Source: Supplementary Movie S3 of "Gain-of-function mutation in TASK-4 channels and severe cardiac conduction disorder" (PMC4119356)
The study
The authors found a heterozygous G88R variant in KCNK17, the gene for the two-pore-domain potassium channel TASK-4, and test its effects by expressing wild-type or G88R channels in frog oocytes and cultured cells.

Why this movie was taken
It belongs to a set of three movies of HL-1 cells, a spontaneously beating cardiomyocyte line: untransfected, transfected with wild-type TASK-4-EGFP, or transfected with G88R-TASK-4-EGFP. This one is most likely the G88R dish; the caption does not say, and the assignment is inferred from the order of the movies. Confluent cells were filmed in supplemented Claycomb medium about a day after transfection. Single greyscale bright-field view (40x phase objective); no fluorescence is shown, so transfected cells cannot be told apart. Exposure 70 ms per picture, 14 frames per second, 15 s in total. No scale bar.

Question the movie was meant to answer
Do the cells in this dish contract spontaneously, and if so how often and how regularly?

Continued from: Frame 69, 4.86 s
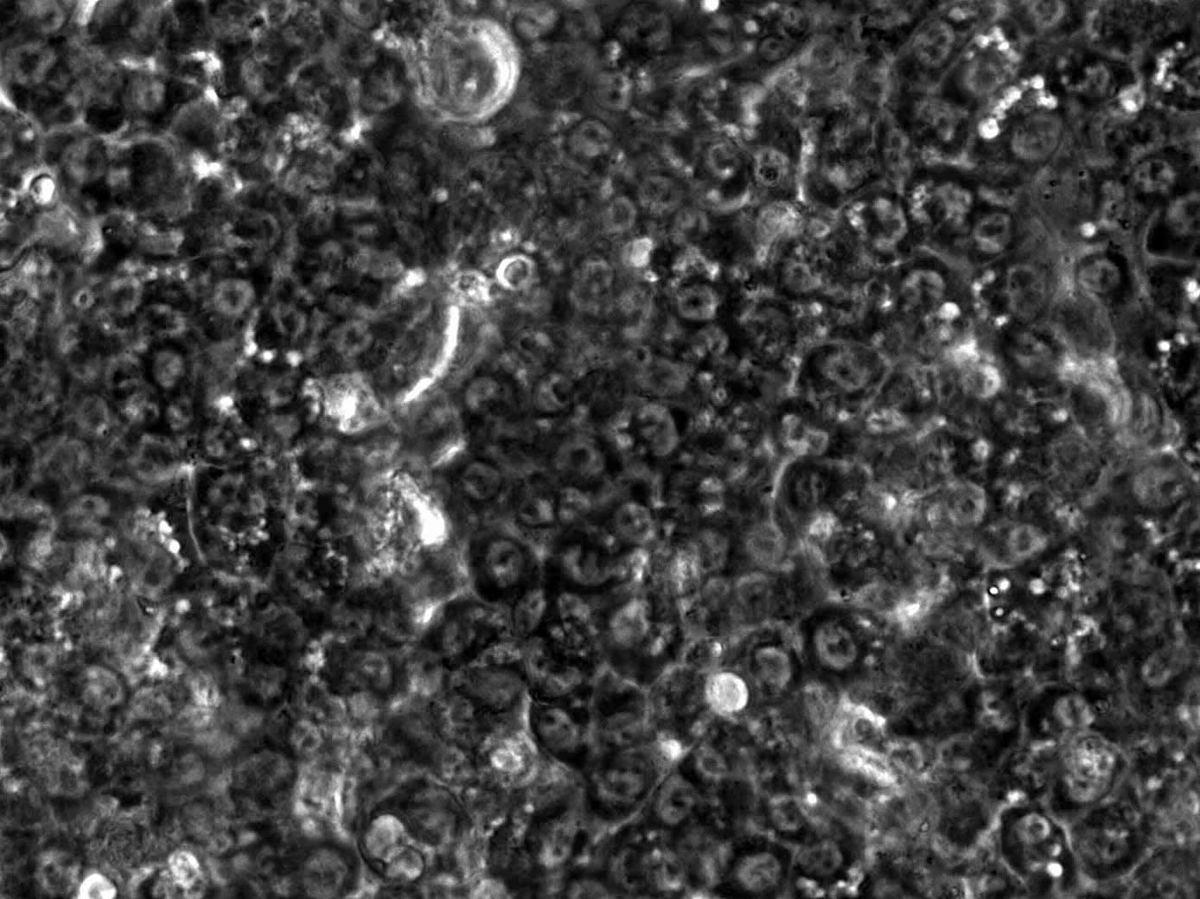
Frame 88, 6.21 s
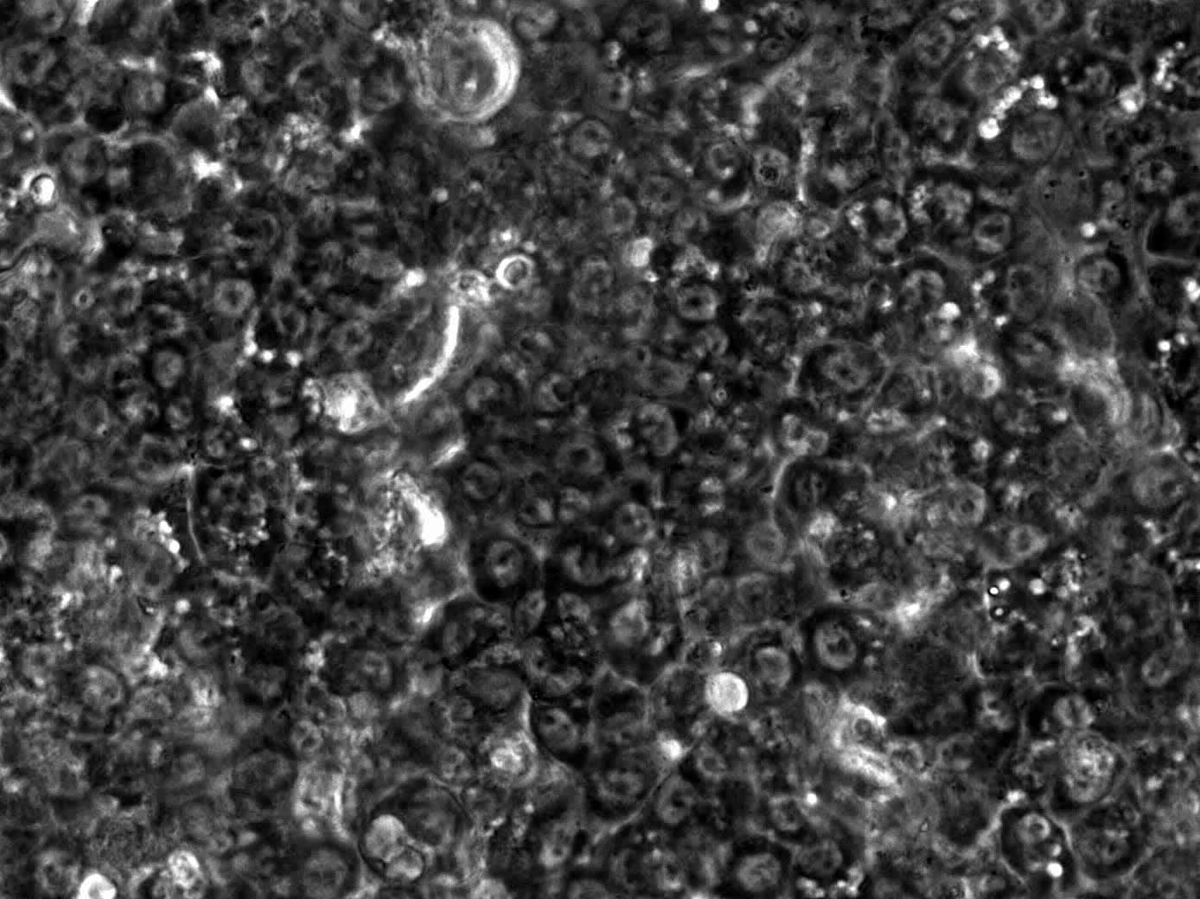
The sheet beats a fifth time early in this interval and then rests. The cells are already well shortened at 5.14 s, peak at 5.21 s and have nearly recoiled by 5.36 s; the ring-like nuclei, the thin borders and the granules then keep their positions through 6.21 s. The rounded cell attached to the middle of the sheet is carried along with the cells beneath it, as a passive passenger would be.

The interval from the fourth beat is about 1.13 s, the same as before. Pacemaking is therefore steady over at least five cycles, with no skipped or early beat. A background potassium current that merely lowers excitability need not make the rhythm irregular: it can slow each depolarisation by the same amount. Whether such a current is responsible cannot be seen here.

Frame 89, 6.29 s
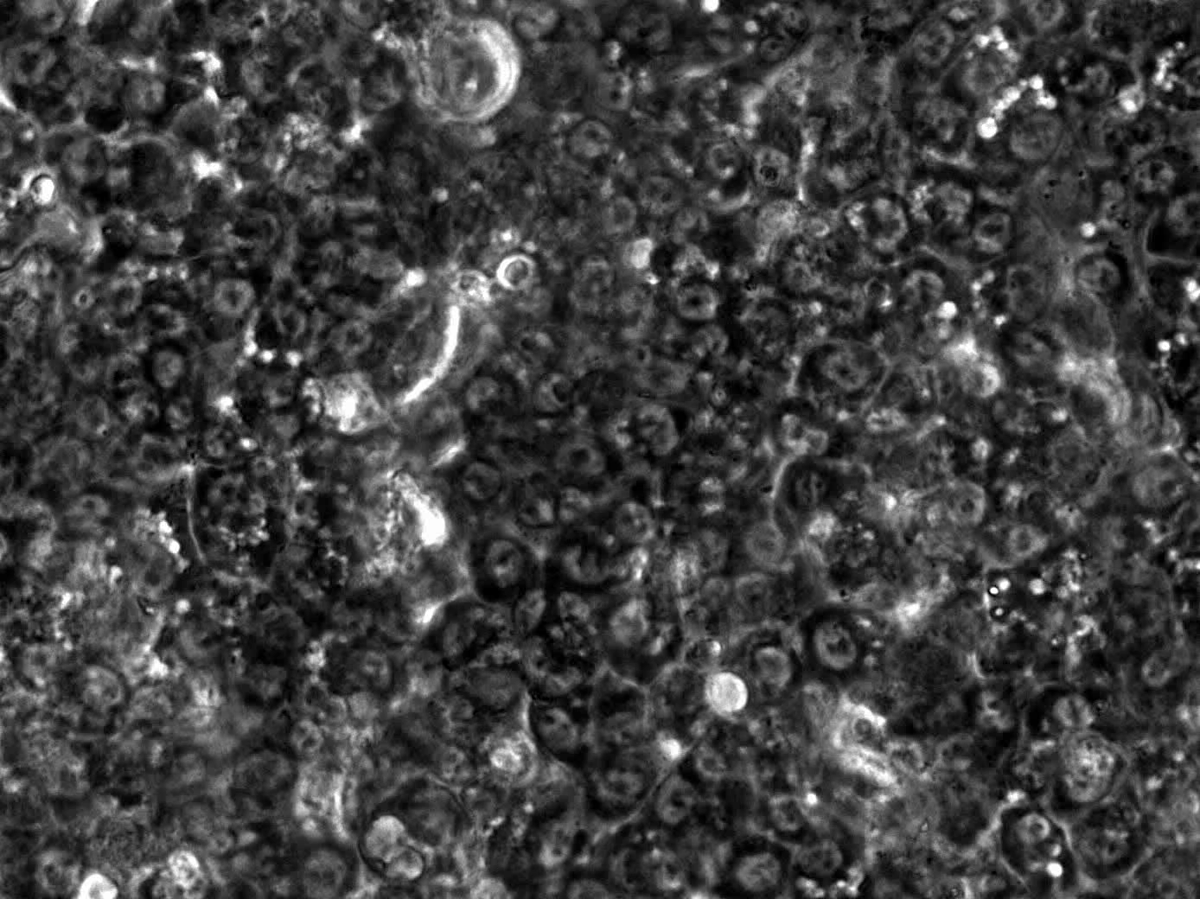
The sixth contraction begins in this step, as calcium release again engages the myofilaments. Within about 70 ms granules and nuclei right of centre are pulled toward the middle of the sheet, and the granular cells left of centre are pulled the opposite way, also toward the middle. The largest shifts are about a fiftieth of a nuclear width or a little more. Cells in two outlying parts of the field do not move, so neither a stage shift nor a focus change of the whole field explains the pattern.

The onset falls close to where the 1.13 s rhythm predicts it. Since both sides of the sheet start within the same picture, excitation crosses this field in less time than one picture takes, as well-coupled cells would allow. Recoil has not yet been seen.

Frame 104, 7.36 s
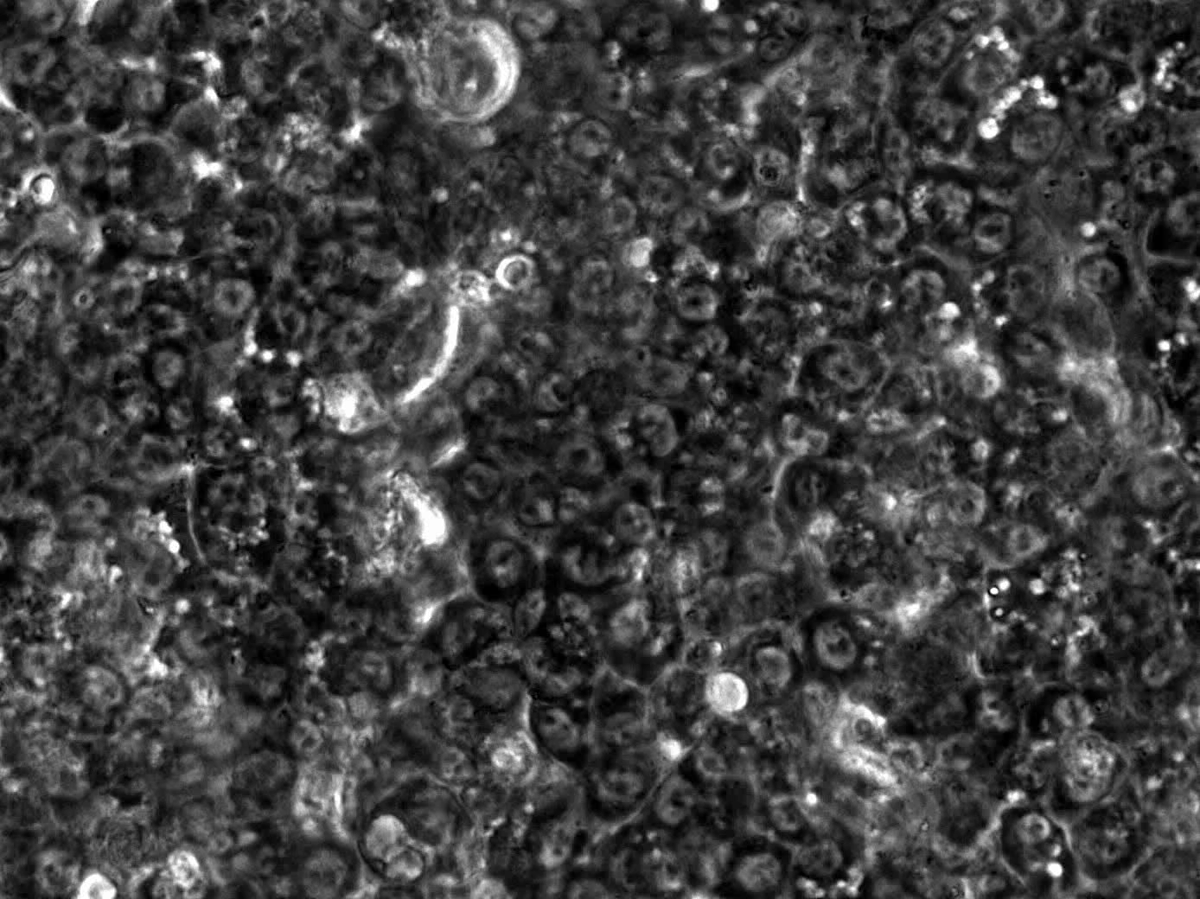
The sixth contraction peaks and relaxes, and the sheet then rests. Cells on both sides of the middle stay pulled in until 6.36 s, have mostly moved back outward by 6.43 s and are at rest by 6.50 s, as expected when the sarcoplasmic reticulum takes calcium back up. They hold their spacing through 7.36 s.

From first movement to near-complete recoil the twitch takes about a quarter of a second. This is brief for a cardiomyocyte, but the same time course has recurred in every beat. Shortening is weak in absolute terms, which may reflect sparse or poorly aligned myofibrils, or strong attachment to the dish. With six beats evenly spaced at about 1.13 s, the sheet beats slowly and regularly; the contribution of G88R is unresolved.

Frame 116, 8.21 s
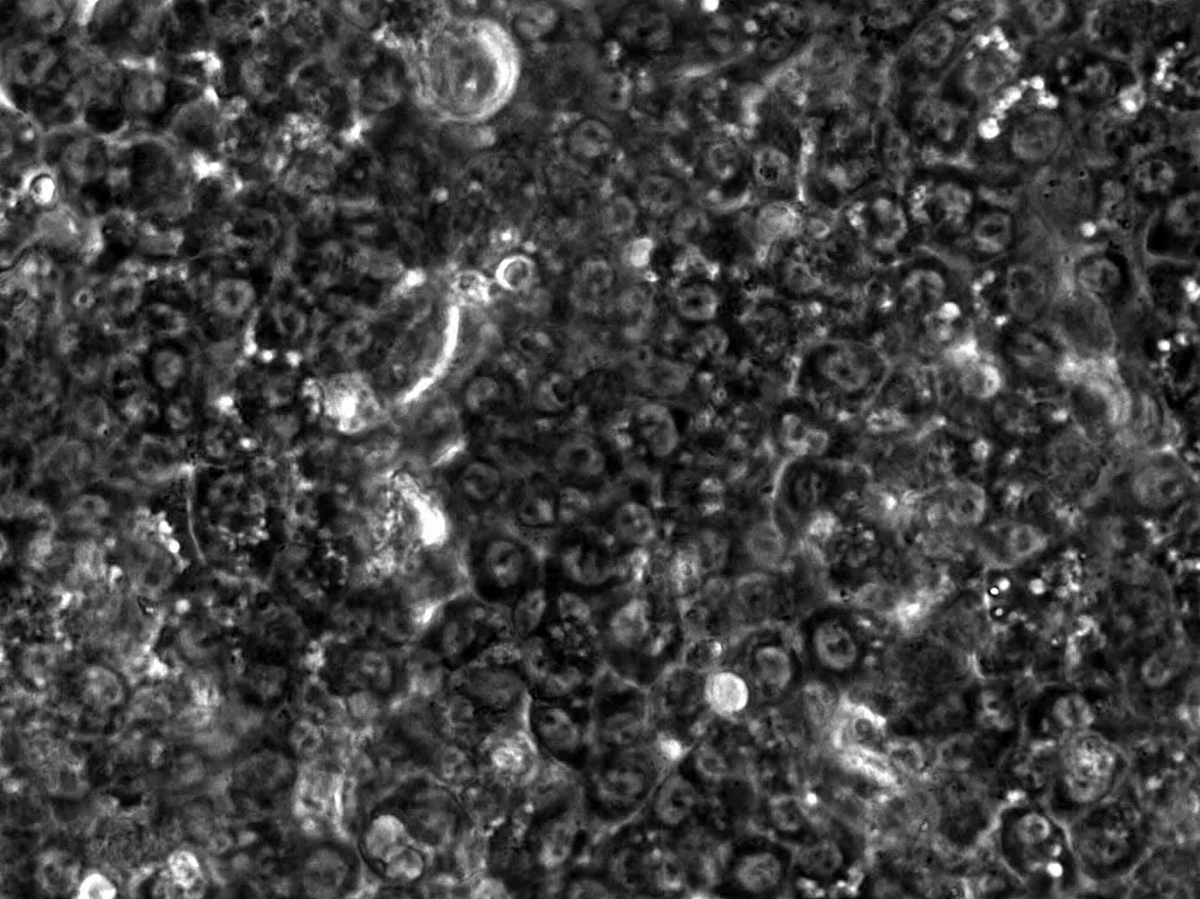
The HL-1 sheet beats a seventh time at the start of this interval. The cells reach full shortening at 7.43 s, are still well pulled in at 7.50 s and have almost returned by 7.57 s. Granules right of centre, nuclei in the middle and the granular cells left of centre all move inward and recoil together, and then keep their spacing through 8.21 s.

The beat follows the sixth by about 1.13 s and has the same size and pattern. Excitation is therefore not failing in any part of the moving region, which would show as a patch dropping out of a beat. Gap-junction coupling probably remains sufficient throughout. The outlying cells that do not move may be firing with too little shortening to see, or may not be firing at all.

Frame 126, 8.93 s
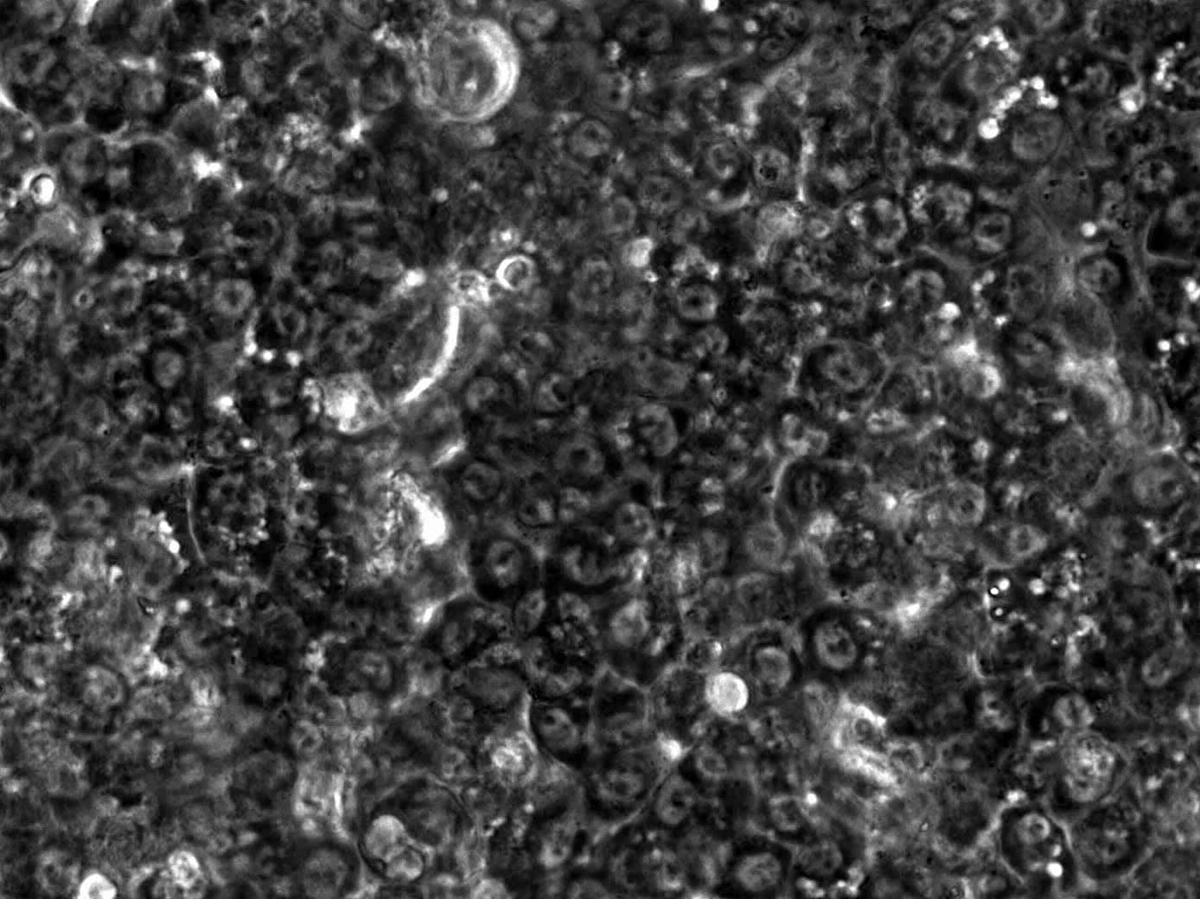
The cells contract an eighth time in this interval. Shortening starts at about 8.50 s, is greatest at 8.57 s, and is nearly reversed by 8.71 s; before and after, nuclei, borders and granules hold still. As in earlier beats, the two sides of the sheet converge and then move apart.

The interval since the seventh beat is 1.12 s, so the rhythm has neither drifted nor skipped over more than half of the recording. Steady timing with unchanged shortening suggests that pacemaking, calcium release and reuptake are all stable, with no sign of fatigue or of alternating strong and weak beats. Stronger potassium leak could set a slow pace like this, but so could weak native pacemaking.

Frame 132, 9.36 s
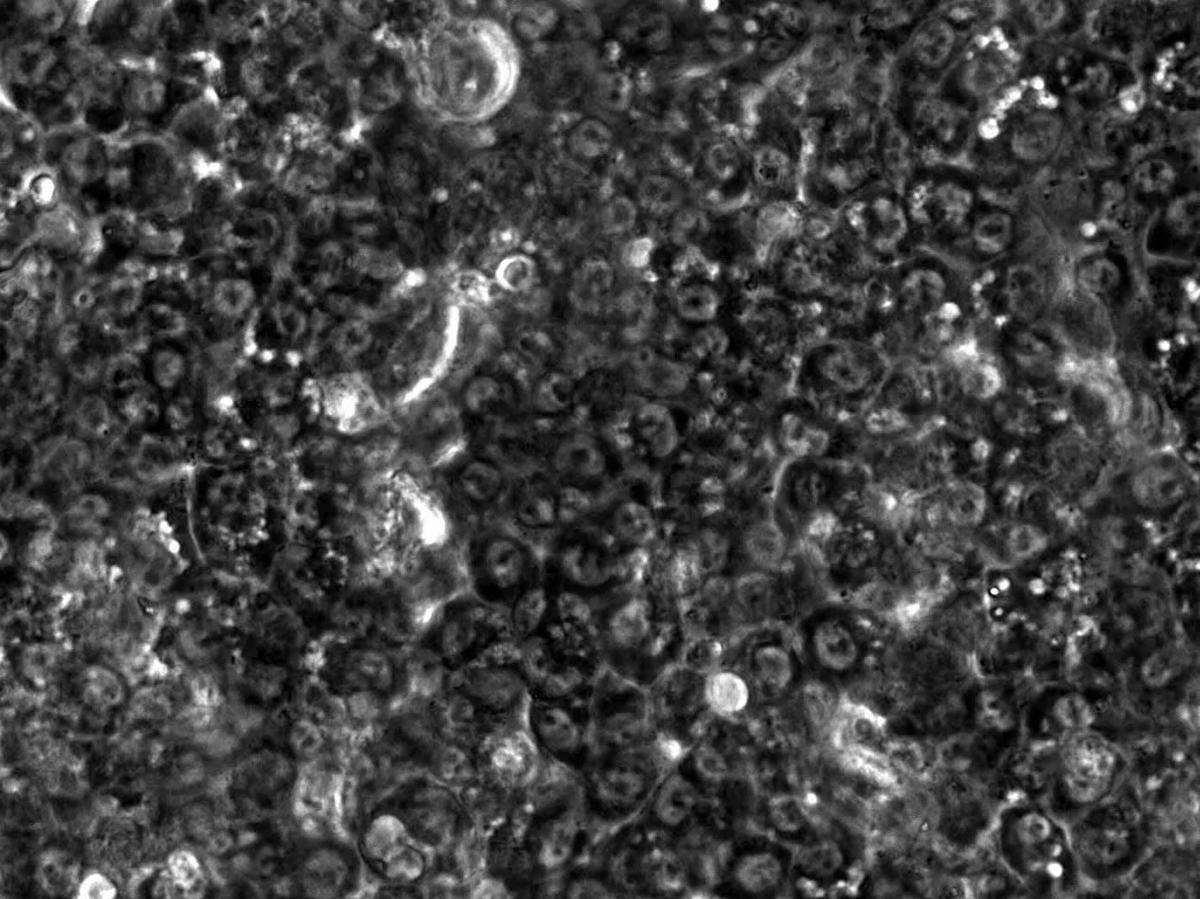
The HL-1 sheet stays mechanically at rest from 8.93 to 9.36 s. In the packed cells beside the bright granular cell near the middle of the sheet, the nuclei, the thin borders and the granules keep their spacing, and the cells right of centre are equally still.

The rest is an ordinary diastolic pause. The eighth beat was at 8.57 s, so at the established interval the next is due near 9.7 s. During this time the membrane is presumably drifting slowly toward threshold with too little free calcium to shorten the myofilaments. No part of the field contracts on its own between the shared beats, which fits cells that follow one common rhythm.

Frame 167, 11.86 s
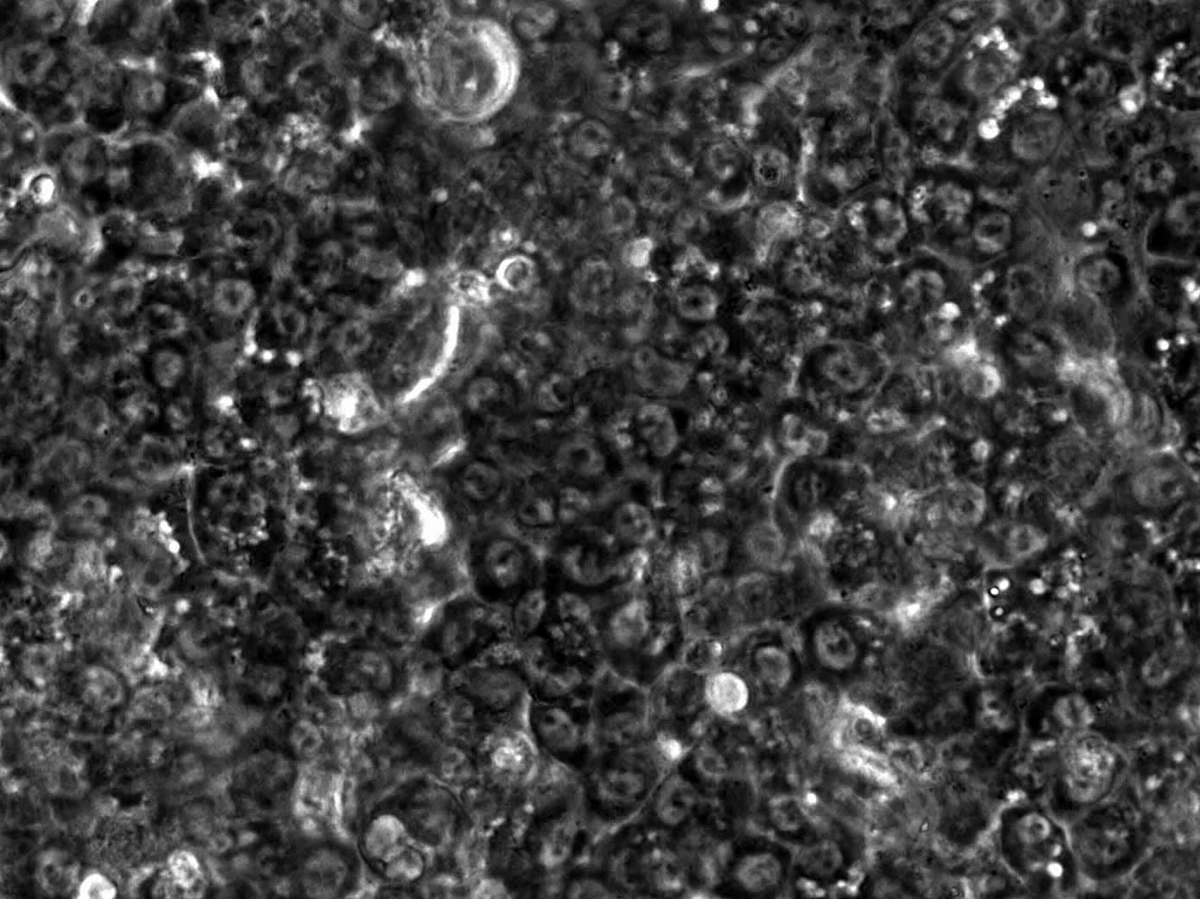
The sheet beats twice in this interval, the ninth and tenth contractions. The ninth starts by 9.64 s, peaks at 9.71 s and is almost over by 9.86 s; the tenth is well under way at 10.79 s, peaks at 10.86 s and is almost over by 11.00 s. Both show the same inward pull from the two sides of the sheet and the same still outlying cells. Between and after them, through 11.86 s, nuclei and granules keep their positions.

The intervals, 1.12 and 1.13 s, match all the earlier ones. The rhythm is thus regular at about 53 per minute, with no pause longer than one cycle. This argues against irregular or failing pacemaker activity. A steady potassium leak could slow such a rhythm without disturbing it, but the movie of this dish cannot identify the current responsible.

